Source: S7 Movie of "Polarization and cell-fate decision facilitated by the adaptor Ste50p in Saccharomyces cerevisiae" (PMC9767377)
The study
The authors follow single yeast cells exposed to mating pheromone (α-factor), which can make cells grow a polarized mating projection called a shmoo. They ask where the signalling adaptor Ste50p is and how much of it there is during this response.

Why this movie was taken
It is one of three movies made to compare, cell by cell, the location of Ste50p with cell shape over time. The cells are a ste50Δ bar1Δ strain carrying GFP-tagged STE50 on a low-copy centromere plasmid under its natural promoter, treated with 2 μM α-factor. Left panel: apparently Ste50p-GFP fluorescence in false colour (black/brown to white, presumably dim to bright). Right panel: apparently the same field in DIC, showing cell outlines. Neighbouring cells enter the field. The paper gives 10 min intervals for its time-lapse imaging in general; the interval for this file is not stated separately. There is no printed clock or scale bar.

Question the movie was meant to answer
Where is Ste50p in a pheromone-treated cell over time, and how does this relate to changes in the cell's shape?

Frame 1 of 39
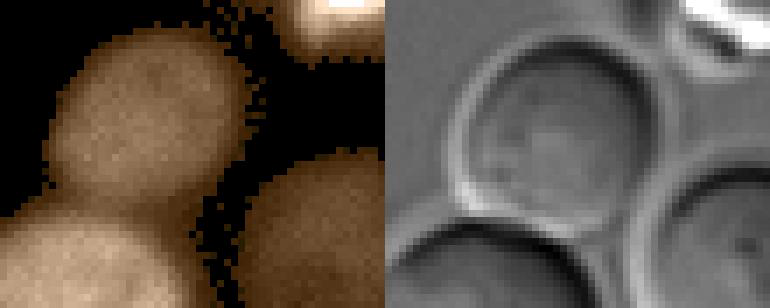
These budding yeast cells carry a pheromone-response pathway that turns an outside signal into cell-cycle arrest, mating-gene expression and directed growth. From other work, α-factor binds the receptor Ste2p, and freed Gβγ recruits the scaffold Ste5p and helps activate Cdc42p at one site on the cortex. Ste50p binds the MAPKKK Ste11p and, through its RA domain, Cdc42p and the membrane protein Opy2p, helping Ste11p signal through Ste7p to Fus3p and Kss1p. Polarized actin and secretion then build the shmoo. Without Bar1p, the cells cannot degrade α-factor by their main route, so stimulation should persist; with STE50 deleted, the tagged copy is their only Ste50p. The movie can therefore ask whether Ste50p gathers where the cell grows.

At this point the central cell has not visibly polarized: it is rounded to slightly oval, with no projection, and flattens against the neighbour below, possibly its mother or daughter. Its Ste50p-GFP is spread through the cytoplasm, with no clear cortical patch. The neighbour below is brighter and the one to the right dimmer, probably reflecting plasmid copy number or expression differences. The very bright, refractile object above may be a dying, autofluorescent cell, so its signal is not safe evidence of high Ste50p.

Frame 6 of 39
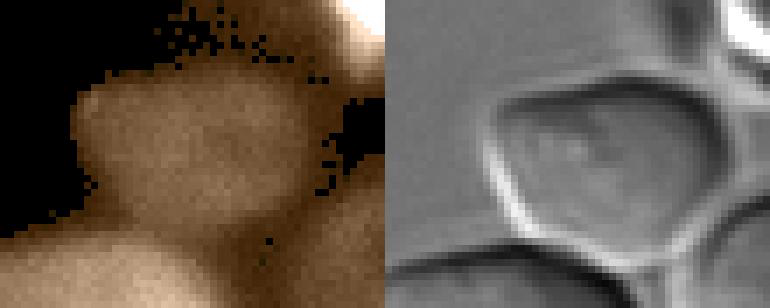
The central cell has broken symmetry and is starting a shmoo: between frames 2 and 4 its rounded outline becomes angular, and by frame 6 it tapers to a blunt corner on the side facing open medium. Cdc42p is probably directing actin cables and vesicle delivery to that site, so that new membrane and wall push the corner outward. The pheromone should be roughly uniform here, so an internal landmark or chance may have set the direction.

Ste50p-GFP now forms a small brighter patch at the cortex of this corner, although most of it remains cytoplasmic. The patch fits recruitment through Cdc42p or Opy2p, but has yet to be shown to last. The shape change appears before the patch is clear, though cytoplasmic signal could hide a weaker, earlier one. A spot in frame 3, on the opposite side near the neighbours, lasts a single frame; it could be a short-lived competing polarity site, but one frame cannot establish that.

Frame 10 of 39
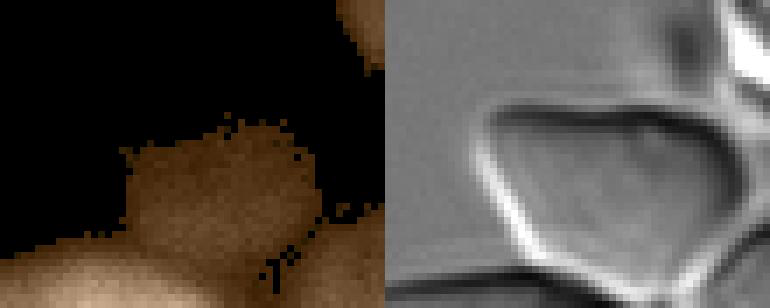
The central cell is growing more as a body than at its chosen corner. From frame 6 to 10 the tapered corner facing open medium barely advances, while the rounded rear and the side against the lower neighbour push outward, so the outline gains roughly a tenth in area by frame 9. Wall insertion and turgor-driven stretching spread over the body would produce this; G1-arrested yeast that fail to shmoo likewise swell isotropically (PMC4831791). The flank beside the corner flattens toward a slight concavity, partly because the body beside it is filling out. The cell keeps its axis, but Cdc42p-directed secretion is probably not yet tightly focused.

Ste50p-GFP is clearest at the corner in frame 7, fades in frame 8 and is no longer distinct in frame 9, while signal toward the rear becomes relatively brighter. The patch therefore outlasts a single frame but is not stable; Ste50p may be exchanging with the cytoplasm, or the patch may have left the focal plane. The thicker cell body could explain the brighter rear. At frame 10 the dimming is graded across the field, severe at the refractile object, about half in this cell and slight in the neighbour below, so uneven illumination is likely and Ste50p loss cannot be inferred.

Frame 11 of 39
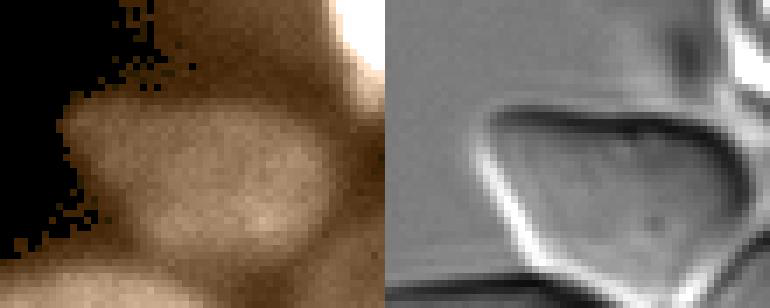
The central cell holds its polarity axis with little visible growth over this interval: its outline is almost the same as in frame 10, with the blunt corner still facing open medium and the flank beside it slightly concave. Any wall insertion at the corner is therefore too slow to show in one frame step.

Ste50p-GFP again fills the cytoplasm and reaches into the tapered corner, so this young projection contains Ste50p but shows no distinct cortical patch. The cell body, especially toward the rear, is brighter than the corner, as expected if soluble Ste50p simply follows cell thickness. Recruitment to the tip may be weak or intermittent at this stage, or hidden by the cytoplasmic pool.

The background and the refractile object brighten along with the cell, which supports an imaging cause for the frame 10 dimming; loss and resynthesis of Ste50p would not alter all of them together.

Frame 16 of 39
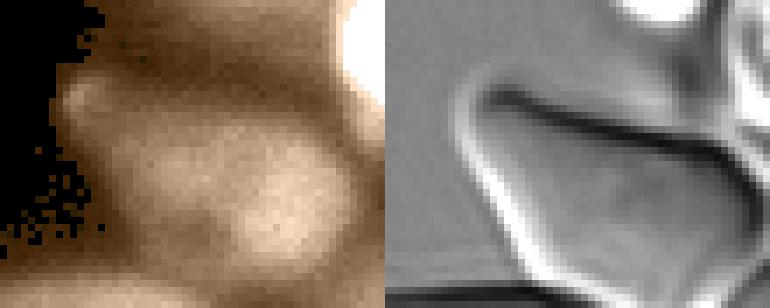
The central cell is now turning its blunt corner into a recognisable shmoo. From frame 11 to 16 the tip advances and narrows, the distance from tip to rear lengthens, and the flank beside the tip becomes a longer slope. Secretion is probably now focused on a smaller area of cortex than before, although some of the tilt could come from the cell pivoting among its neighbours.

Ste50p-GFP gathers again at this same tip: it is weak in frames 12 and 13, a distinct spot in frame 14, more diffuse in frame 15 and compact again in frame 16. Repeated recruitment to the growing end supports intermittent enrichment there, probably through Cdc42p or Opy2p, while the sharpening of the tip accompanies it. This does not show that Ste50p drives growth.

Most Ste50p remains in the cell body, where the signal becomes uneven and rises by roughly a fifth in the middle and more at the rear, while the neighbour below stays level. A change of overall scaling is therefore unlikely, and Ste50p may be accumulating in this cell; glare spreading from the refractile neighbour could still supply part of the rise. A vacuole excluding Ste50p could explain the dimmer areas.

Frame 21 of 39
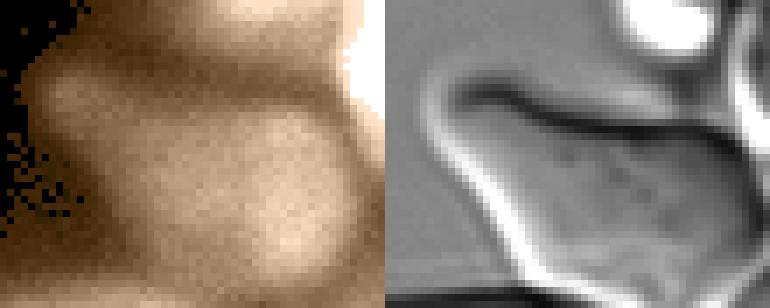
The central cell has moved from a tapered corner to a true projection. From frame 16 to 21 its tip advances steadily into open medium while its rear hardly moves, and the upper flank changes from a straight slope to a concave neck behind a rounded tip. Polarized secretion is probably now adding wall mainly at the end. The body also swells slightly on its upper side, so growth is not confined to the tip.

Ste50p-GFP loses its compact tip spot by frame 17, is only mildly enriched there in frames 18 and 19, and by frame 21 forms a diffuse glow within the lobe. Visible tip growth therefore continues without a sharp Ste50p patch, although blur or cytoplasmic signal could hide a small cortical pool. Most Ste50p remains in the body, brightest at the rear. Small granules that shift between frames there could be vacuoles or lipid droplets.

A neighbour's edge also extends toward this cell from above, by growth or drift.

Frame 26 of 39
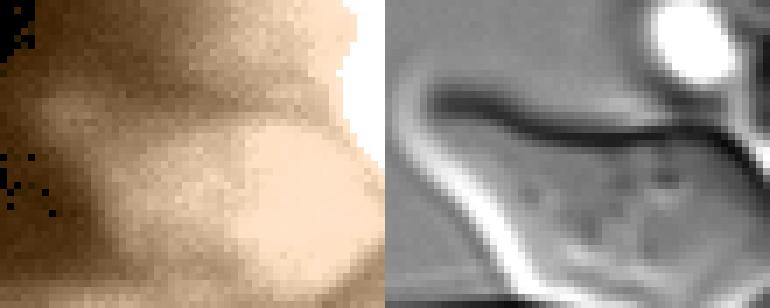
The central cell keeps elongating, but how much of this is tip growth is less certain than before. From frame 21 to 26 its DIC outline extends into open medium and the projection narrows behind the tip, with a longer concave upper neck, as polarized secretion at the end would produce. The whole lower flank shifts the same way, however, and the edge of Ste50p-GFP at the tip hardly moves, so channel misalignment or focus could account for part of the advance. The rear, almost fixed before, now moves outward against its neighbours in both views. Wall expansion or turgor-driven stretching of the body would explain that, and displacement among crowded cells could add to it.

Ste50p-GFP stays faint and diffuse in the projection, with no compact tip patch like that of frame 16, so the shmoo holds and refines its shape without visible strong enrichment. The rear signal fluctuates until frame 23, then rises to near display saturation by frame 26. Ste50p or GFP may be accumulating there, but the neighbour above and the background also brighten, so scaling, focus or stray light contributes. Internal granules become more conspicuous, perhaps as vacuoles remodel; stress or a change of focal plane could also explain them.

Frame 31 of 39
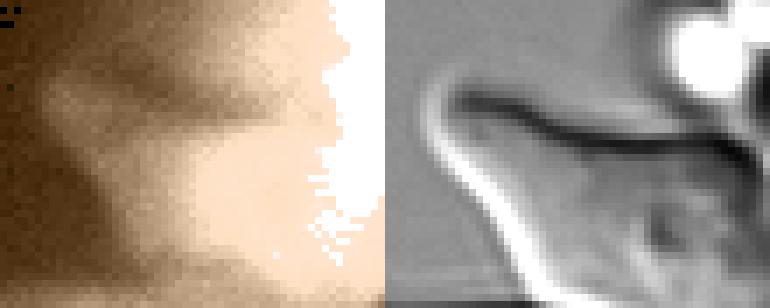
The central cell maintains its single shmoo without visible net growth. Between frames 26 and 31 the projection keeps its rounded end and its concave flanks, including a lower-flank hollow like that already present around frame 23, so this is not a new constriction. The DIC outline slides back toward the body in step with the refractile neighbour, and the projection looks slightly broader just behind its tip, close to its form in frame 21. Ste50p-GFP at the tip does not shift with it, so drift, focus or channel misalignment is likelier than retraction. A stable wall with little new insertion would look like this, though slow growth could be hidden.

Ste50p-GFP stays faint and fairly diffuse in the projection, at most mildly enriched at its end by frame 31, so an established shmoo persists without a strong tip patch. Signal in the body saturates progressively from rear to middle. Ste50p may be accumulating there, but the neighbour's glare now merges with the rear and the background rises too, so its amount cannot be judged. Granules give way to coarser, shifting structures, probably remodelling vacuoles, although stress or focus change remains possible.

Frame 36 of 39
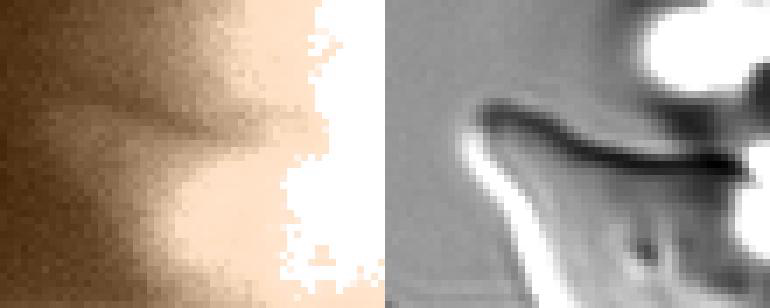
The central cell keeps its polarized form, but growth no longer shows: its tip recedes gradually from frame 33 to 36 as neighbours press in at the rear. The flank facing the refractile neighbour also moves inward, leaving a smaller cell outline and a narrower, more pointed tip. The refractile neighbour spreads the opposite way, and another very bright object reaches the rear, so the shared drift suggested earlier cannot explain the whole shift. Crowding may be pivoting or tilting the cell, changing the section in focus; shrinkage through lost turgor is possible but unproven. The cell wall makes active retraction unlikely.

Ste50p-GFP is mildly enriched at the tip until about frame 33, then fades into the haze, with no compact patch by frame 36. Dispersal from the tip, defocus or stray light could each explain this. Saturation and glare in the body prevent any estimate of Ste50p abundance. The internal structures change without a lasting trend, so continued vacuole movement is only a guess.

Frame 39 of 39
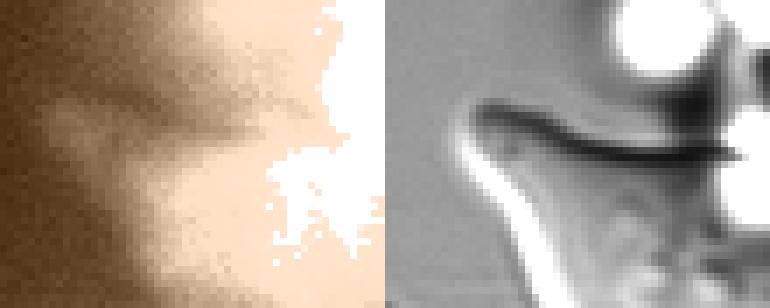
The central cell ends the movie as a stable, single shmoo. The recession of its tip stops: the end draws back very slightly in frames 37 and 38 and returns by frame 39 to about its place in frame 36, looking a little blunter. With no net movement, neither continued shrinkage nor renewed growth is visible. Small pivoting or tilting among crowded neighbours fits, especially as the bright objects near the rear keep shifting, but a turgor change that has already run its course cannot be excluded.

Ste50p-GFP is hard to distinguish at the tip in frames 37 and 38, but in frame 39 forms a faint, elongated enrichment there and along the adjoining lower flank. Recruitment through Cdc42p or Opy2p may persist weakly in this old projection, although a single faint frame or a change of focus is weak evidence. The body's saturated area becomes patchier, but glare still prevents an estimate of abundance.

Across the movie, Ste50p visits the growing end repeatedly while most stays in the body; visible growth does not require a continuous sharp patch. Its causal role remains untested here.

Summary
Pheromone signalling in yeast couples receptor Ste2p and Gβγ to a MAPK cascade and to Cdc42p-directed growth. From other work, Ste50p links Ste11p to membrane-bound partners such as Opy2p (PMC6347418). Here the central cell starts rounded, with Ste50p-GFP throughout its cytoplasm (frame 1). It breaks symmetry by frames 2-4 and has a blunt corner with a small Ste50p patch in frames 6-7. The patch fades by frames 8-9, while the body enlarges more than the corner advances, and it returns at the same end in frames 12-16 as the tip narrows. The cell then builds a necked shmoo by frame 21 with only diffuse Ste50p there. It elongates further to about frame 26, though how much of that is tip growth is uncertain. The single projection persists to frame 39, while crowding probably tilts or displaces the cell. If frames are 10 min apart, symmetry breaks within about 30 min of the first frame (the time since pheromone addition is not given), the neck is clear at about 200 min, and the movie lasts about 380 min. Signal in the body already rises from about frame 9 to 16 while the neighbour below stays level, so Ste50p may be accumulating; spreading glare, then saturation and a brighter background, prevent a firm claim.

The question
The movie answers this partly. Most Ste50p stays in the cell body throughout, and a smaller pool gathers intermittently at the end that becomes the shmoo: clearly in frames 6-7 and 14-16, mildly around frames 31-34, and doubtfully in frame 39. Its place therefore matches the growth site, but its timing matches growth only loosely. The outline becomes angular before the patch is clear (frames 2-6), and the tip advances with only diffuse signal in frames 17-21. The compact patch is confined to the period when the projection is forming, and tip enrichment is weak or absent once the shape has settled. Two companion cells show the same trend more clearly: a Ste50p spot sits at the tip as the shmoo forms and fades afterwards, as expected if Ste50p leaves a mature projection. Blur and cytoplasmic signal could hide a small cortical pool. With one well-followed cell and no perturbation, this movie shows association, not cause, and cannot give a reliable time course of Ste50p amount.

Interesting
The Ste50p patch comes and goes at one site. In mating yeast, Cdc42p clusters appear, disappear and relocate before settling (PMC10569529), so the patch could report an unsteady polarity site; rapid exchange or focus changes could also explain it. I am moderately confident in the reappearance, but not in the mechanism. Fast z-stacks with a Cdc42p-GTP reporter and a membrane marker, in wild-type and RA-domain mutant Ste50p, would test it.

The cell keeps one axis, pointing away from its neighbours, although pheromone should be roughly uniform. At concentrations far above receptor affinity, as 2 μM is, bud-site marks can direct the shmoo, whereas at physiological doses its direction is random relative to them (PMC4831791). Contact with neighbours or chance could still have set it here. The persistence is clear, but one cell cannot reveal the cause. Bud-scar staining in many isolated and crowded cells, with and without Rsr1p, would help.

The cell body enlarges early, with the outline gaining about a fifth in area between frames 2 and 11, and its rear moves outward again in frames 21-26, while granules give way to coarser structures by frame 31. Arrested cells may keep growing isotropically while vacuoles remodel, or the cell may be stressed. I am fairly confident in the early enlargement but not in the later one, because crowding and focus change too. Vacuole and viability dyes with 3D volume measurements in isolated cells would separate these.

